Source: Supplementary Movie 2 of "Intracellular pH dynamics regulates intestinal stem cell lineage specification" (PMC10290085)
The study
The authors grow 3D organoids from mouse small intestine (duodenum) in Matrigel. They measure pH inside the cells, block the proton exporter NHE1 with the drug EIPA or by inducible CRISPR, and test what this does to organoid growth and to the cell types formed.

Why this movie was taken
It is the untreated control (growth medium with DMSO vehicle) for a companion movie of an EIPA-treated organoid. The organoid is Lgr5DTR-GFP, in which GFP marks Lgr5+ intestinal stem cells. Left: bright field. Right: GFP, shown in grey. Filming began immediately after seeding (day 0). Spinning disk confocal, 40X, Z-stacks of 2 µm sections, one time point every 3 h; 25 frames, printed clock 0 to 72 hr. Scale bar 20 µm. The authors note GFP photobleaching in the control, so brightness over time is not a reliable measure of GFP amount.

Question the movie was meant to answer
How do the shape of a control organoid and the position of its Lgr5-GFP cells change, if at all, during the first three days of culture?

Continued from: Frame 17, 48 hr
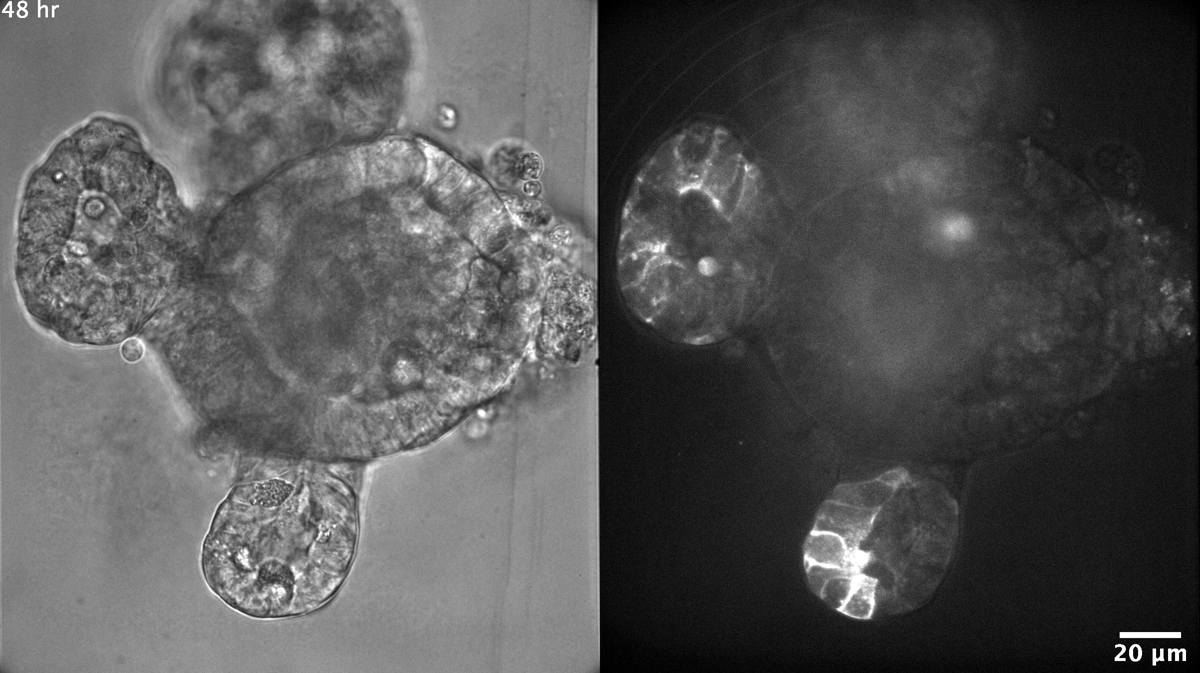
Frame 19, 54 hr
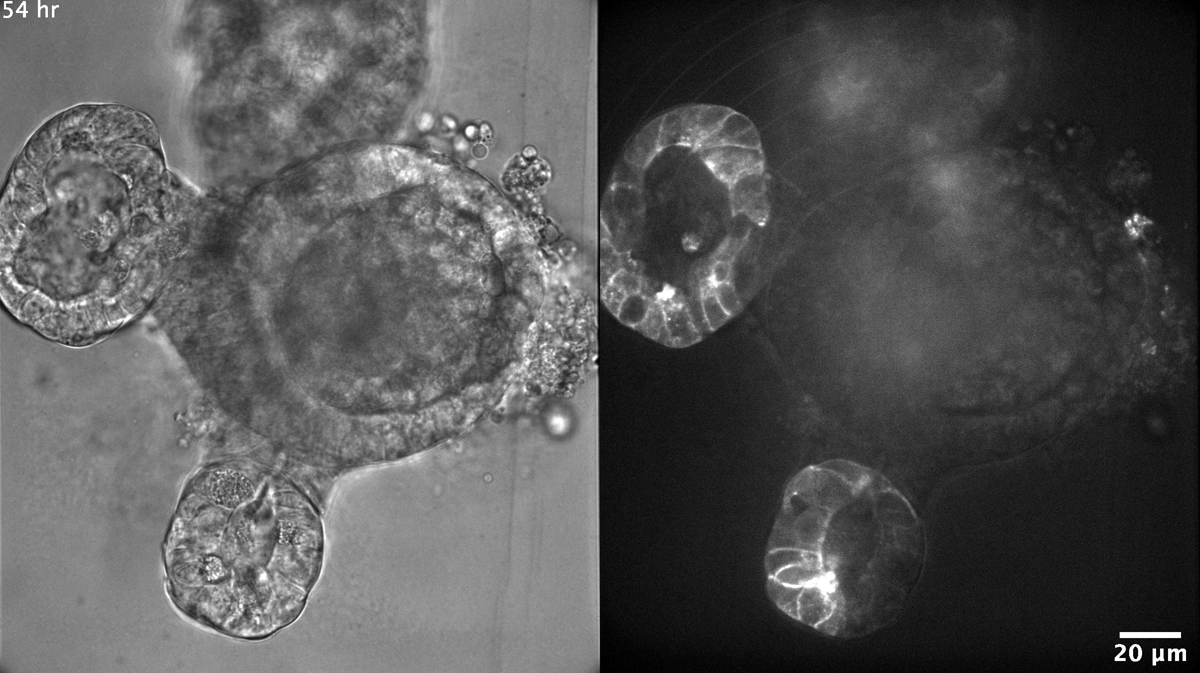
The flank crypt again shows a broad lumen, and its Lgr5+ wall is now tall. The lumen reaches about 27 by 38 µm at 51 hr and holds that size to 54 hr, while the wall remains about 15 µm thick rather than the 5-6 µm of 45 hr. Fluid has probably been accommodated by an enlarged epithelium, with division likely but no mitosis clearly visible. Crypt length rises only from about 73 to 78 µm, so a more central section explains part of the wider lumen. GFP-outlined cells now surround most of the cavity, including near the neck, interspersed with rounder GFP-poor cells.

The first bud remains near 51 µm wide and opens its slit into a lumen about 16 by 25 µm. Its brightest Lgr5+ cells persist as a cluster with converging apices on one side of the tip. Granule-packed Paneth candidates remain beside that lumen and near the neck. The body keeps thick walls without clear GFP outlines, so stem-cell identity remains concentrated in the crypts.

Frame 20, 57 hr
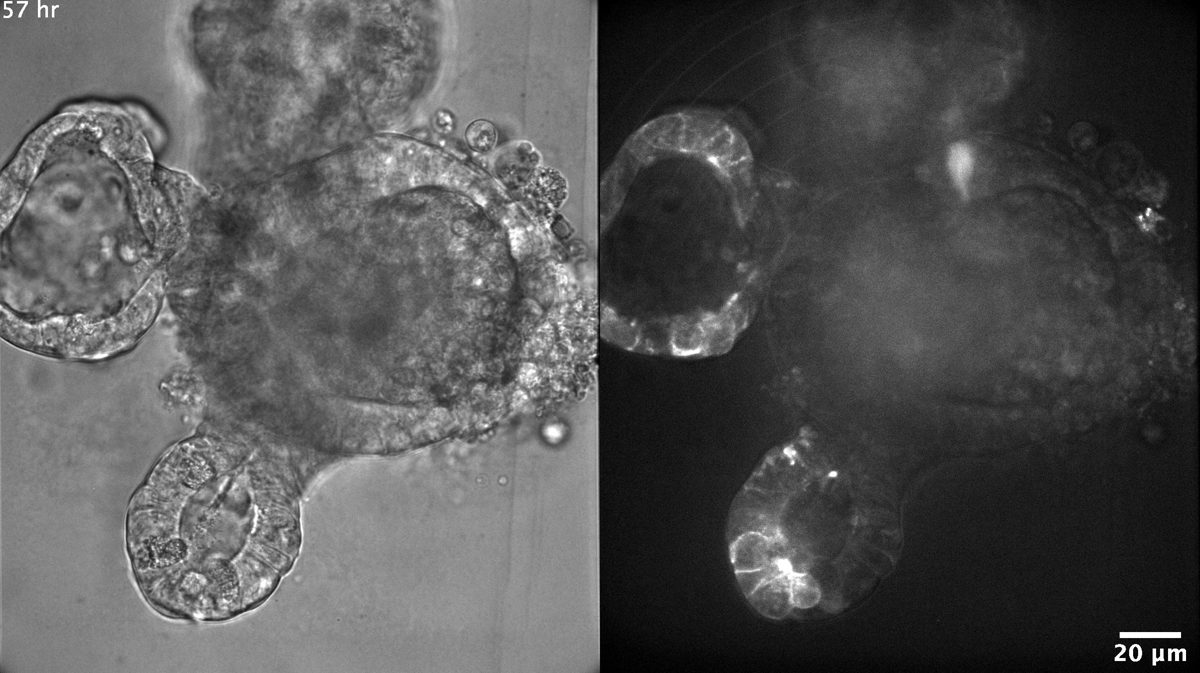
The flank crypt is inflating further, and its Lgr5+ wall stretches unevenly. Its lumen grows from about 27 by 38 to at least 45 by 52 µm (the field edge cuts it off), and the crypt enlarges from about 78 to 85 µm, so fluid is probably entering in more than one episode. The wall facing the body thins to about 6-8 µm and shows little GFP, while the two ends stay about 13-17 µm thick and GFP-positive. Whether stretched cells there lose Lgr5 or simply lie in another section is unresolved.

The first bud grows modestly, from about 53 to 57 µm wide, and its lumen widens to about 24 by 29 µm. Its brightest Lgr5+ cells still form a rosette at one side of the tip, beside granule-packed Paneth candidates, so the niche holds its position as the lumen expands. The third outgrowth, now about 80 µm across and still mostly out of focus, shows thin GFP lines at one edge, so it probably contains Lgr5+ cells too.

A filled, GFP-bright cell tapering toward the lumen comes into focus in the body wall, a few micrometres from where a compact out-of-focus glow lay at 54 hr. It is therefore probably an existing cell entering the section, not a new one, and its shape fits an enteroendocrine cell.

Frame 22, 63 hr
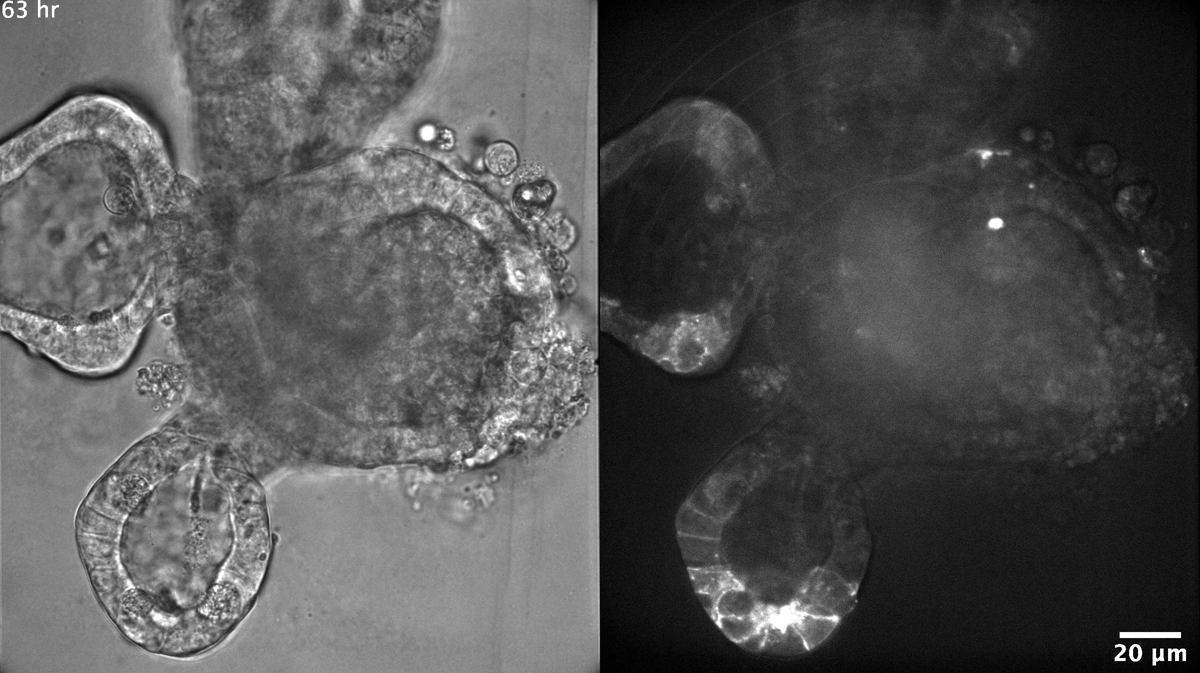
The first crypt is now the one filling with fluid, and its Lgr5+ niche stays at the tip while the side walls stretch only slightly. Its lumen enlarges steadily from about 24 by 29 to 37 by 50 µm, and the crypt widens from about 56 to 63 µm, so refocusing alone cannot explain the change. Its wall remains columnar, thinning only from about 15-16 to 12-14 µm; added cells may help cover the larger circumference, though I see no clear mitosis. A file of granular material now runs from the neck into the lumen, probably secreted mucus or granules. Paneth cells in enteroids can release granules into the lumen (PMC6389922), though no release is caught here.

The brightest Lgr5+ rosette now lies at the tip between two granule-packed cells, one dark inside, the other with patchy weak GFP, which strengthens their identification as Paneth cells. GFP outlines weaken along the walls toward the neck, consistent with daughters losing Lgr5.

The flank crypt stays inflated and partly outside the field. GFP outlines concentrate in one thick end, which forms a pocket, and blur in the other; focus could explain this.

In the body wall, the filled cell gives way to a compact apical spot and a basal streak, either its two ends in another section or fragments of a dying cell.

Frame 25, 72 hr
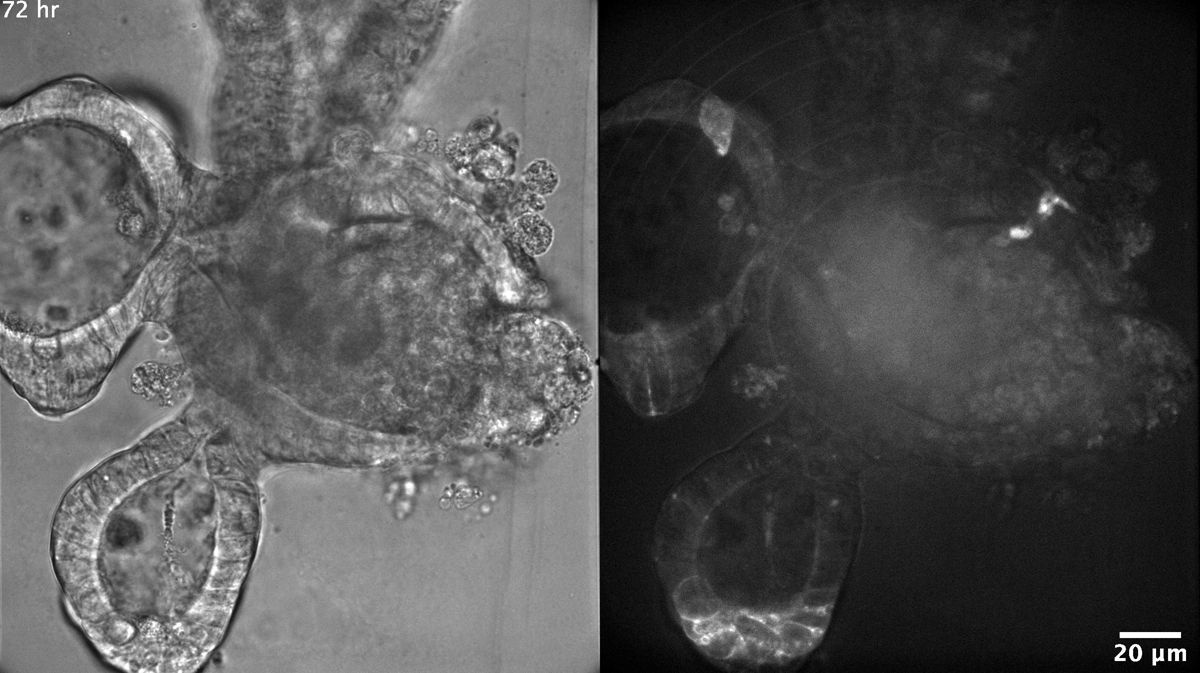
The first crypt is lengthening, its Lgr5+ zone remains a cap at the tip, and it appears to shed a granule-filled cell. The crypt widens from about 63 to 67 µm and its tip reaches the field edge, but its lumen grows little and its side walls recover to about 15 µm, now finely striated by slender columnar cells. This favours added cells over stretching, though no mitosis is clear. GFP outlines in one side wall weaken relative to the tip by 66 hr, while the other wall was already dim; this fits daughters losing Lgr5 as they leave the niche, but a change of section could mimic it. A granular cell in the side wall near the neck straddles the apical surface by 69 hr and lies in the lumen at 72 hr beside a closed wall, so a secretory cell, perhaps Paneth, has probably been extruded.

The flank crypt's lumen enlarges, yet its thick GFP-outlined end steadily grows into a wedge about 27 µm tall (19 before), with cells converging apically, probably a secondary crypt bud. A filled, tapering GFP cell at its other end may be enteroendocrine. The third outgrowth now resolves into a broad tube with striated walls and little clear GFP.

In the body wall, a filled cell reappears at 69 hr, then the spot and streak nearly join, favouring one cell sectioned differently over fragments.

Over 72 h, the ovoid became a multi-crypt organoid with Lgr5+ cells concentrated in its crypts.

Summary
An intestinal organoid is a closed epithelium in which Lgr5+ stem cells normally sit beside Paneth cells in crypts and their daughters differentiate as they leave. At 0 hr this one is a compact ovoid, its Lgr5-GFP cells grouped at one pole and the adjoining flank. By 6 hr the body inflates and the polar group bulges into a first crypt, probably through apical constriction. By 24 hr a flank crypt also holds GFP-outlined cells, and a third, defocused bulge extends opposite.

From 33 to 39 hr crypt lumens become visible, with granule-packed Paneth candidates among the GFP-outlined cells, and the third outgrowth probably hollows too. The flank crypt swells sharply at 45 hr, may shrink slightly by 48 hr and swells further at 57 hr; the first crypt fills from 54 to 63 hr. By 72 hr the first crypt's GFP forms a tip cap above columnar side walls, a granule-filled cell has probably been extruded into its lumen, and the flank crypt has a GFP-positive wedge. Growth probably combines division with fluid entry, although no mitosis was clearly seen.

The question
The movie answers this clearly for this organoid's shape and partly for Lgr5 position. An ovoid (0 hr) becomes a body with two crypts and a third outgrowth (24 hr), which enlarge and hollow out (39, 54, 72 hr). Lgr5-GFP cells go from one polar-to-flank region to separate crypt domains, while the body lacks GFP-outlined cells in the sections shown. Within the first crypt, GFP occupies most of the bud at 24 hr, dims toward the neck by 39 hr, and is a tip cap from 63 to 72 hr.

Bleaching and shifting focus prevent stem-cell counts and could exaggerate the narrowing. The third outgrowth shows only diffuse glow and a few GFP lines (57 hr), and the flank crypt leaves the field. One control organoid cannot show what NHE1 does.

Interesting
1. The flank crypt swells within 3 h at 45 hr, flattening GFP-positive cells, and its GFP-outlined wall is tall again in later sections. Stem cells may tolerate such stretching, and crypts may fill in episodes. I am confident of the swelling but not of true deflation, since the 48 hr outline shrinks too little to explain the smaller lumen. Test with minute-scale 3D imaging, CFTR inhibition or forskolin, and luminal dye to trace leakage.

2. GFP-outlined cells at 0 to 6 hr lie on the flank near the later second crypt, so one polar-to-flank stem-cell region may have split into two crypts; new Lgr5 expression is the alternative. By 72 hr the flank crypt's GFP is again concentrated in a wedge, possibly a secondary bud. Both are moderately to weakly supported. Test with Lgr5 lineage tracing and Paneth staining.

3. Isolated, tapering GFP-filled cells occur in the body wall (0 to 9 hr and 57 to 72 hr, with a compact out-of-focus glow over the body from 27 hr) and in the flank crypt (66 to 72 hr), so some may be one long-lived cell. They may be enteroendocrine or tuft cells retaining GFP, or autofluorescent. Identity is uncertain. Test with chromogranin A, DCLK1 and anti-GFP staining, plus GFP-negative organoids.

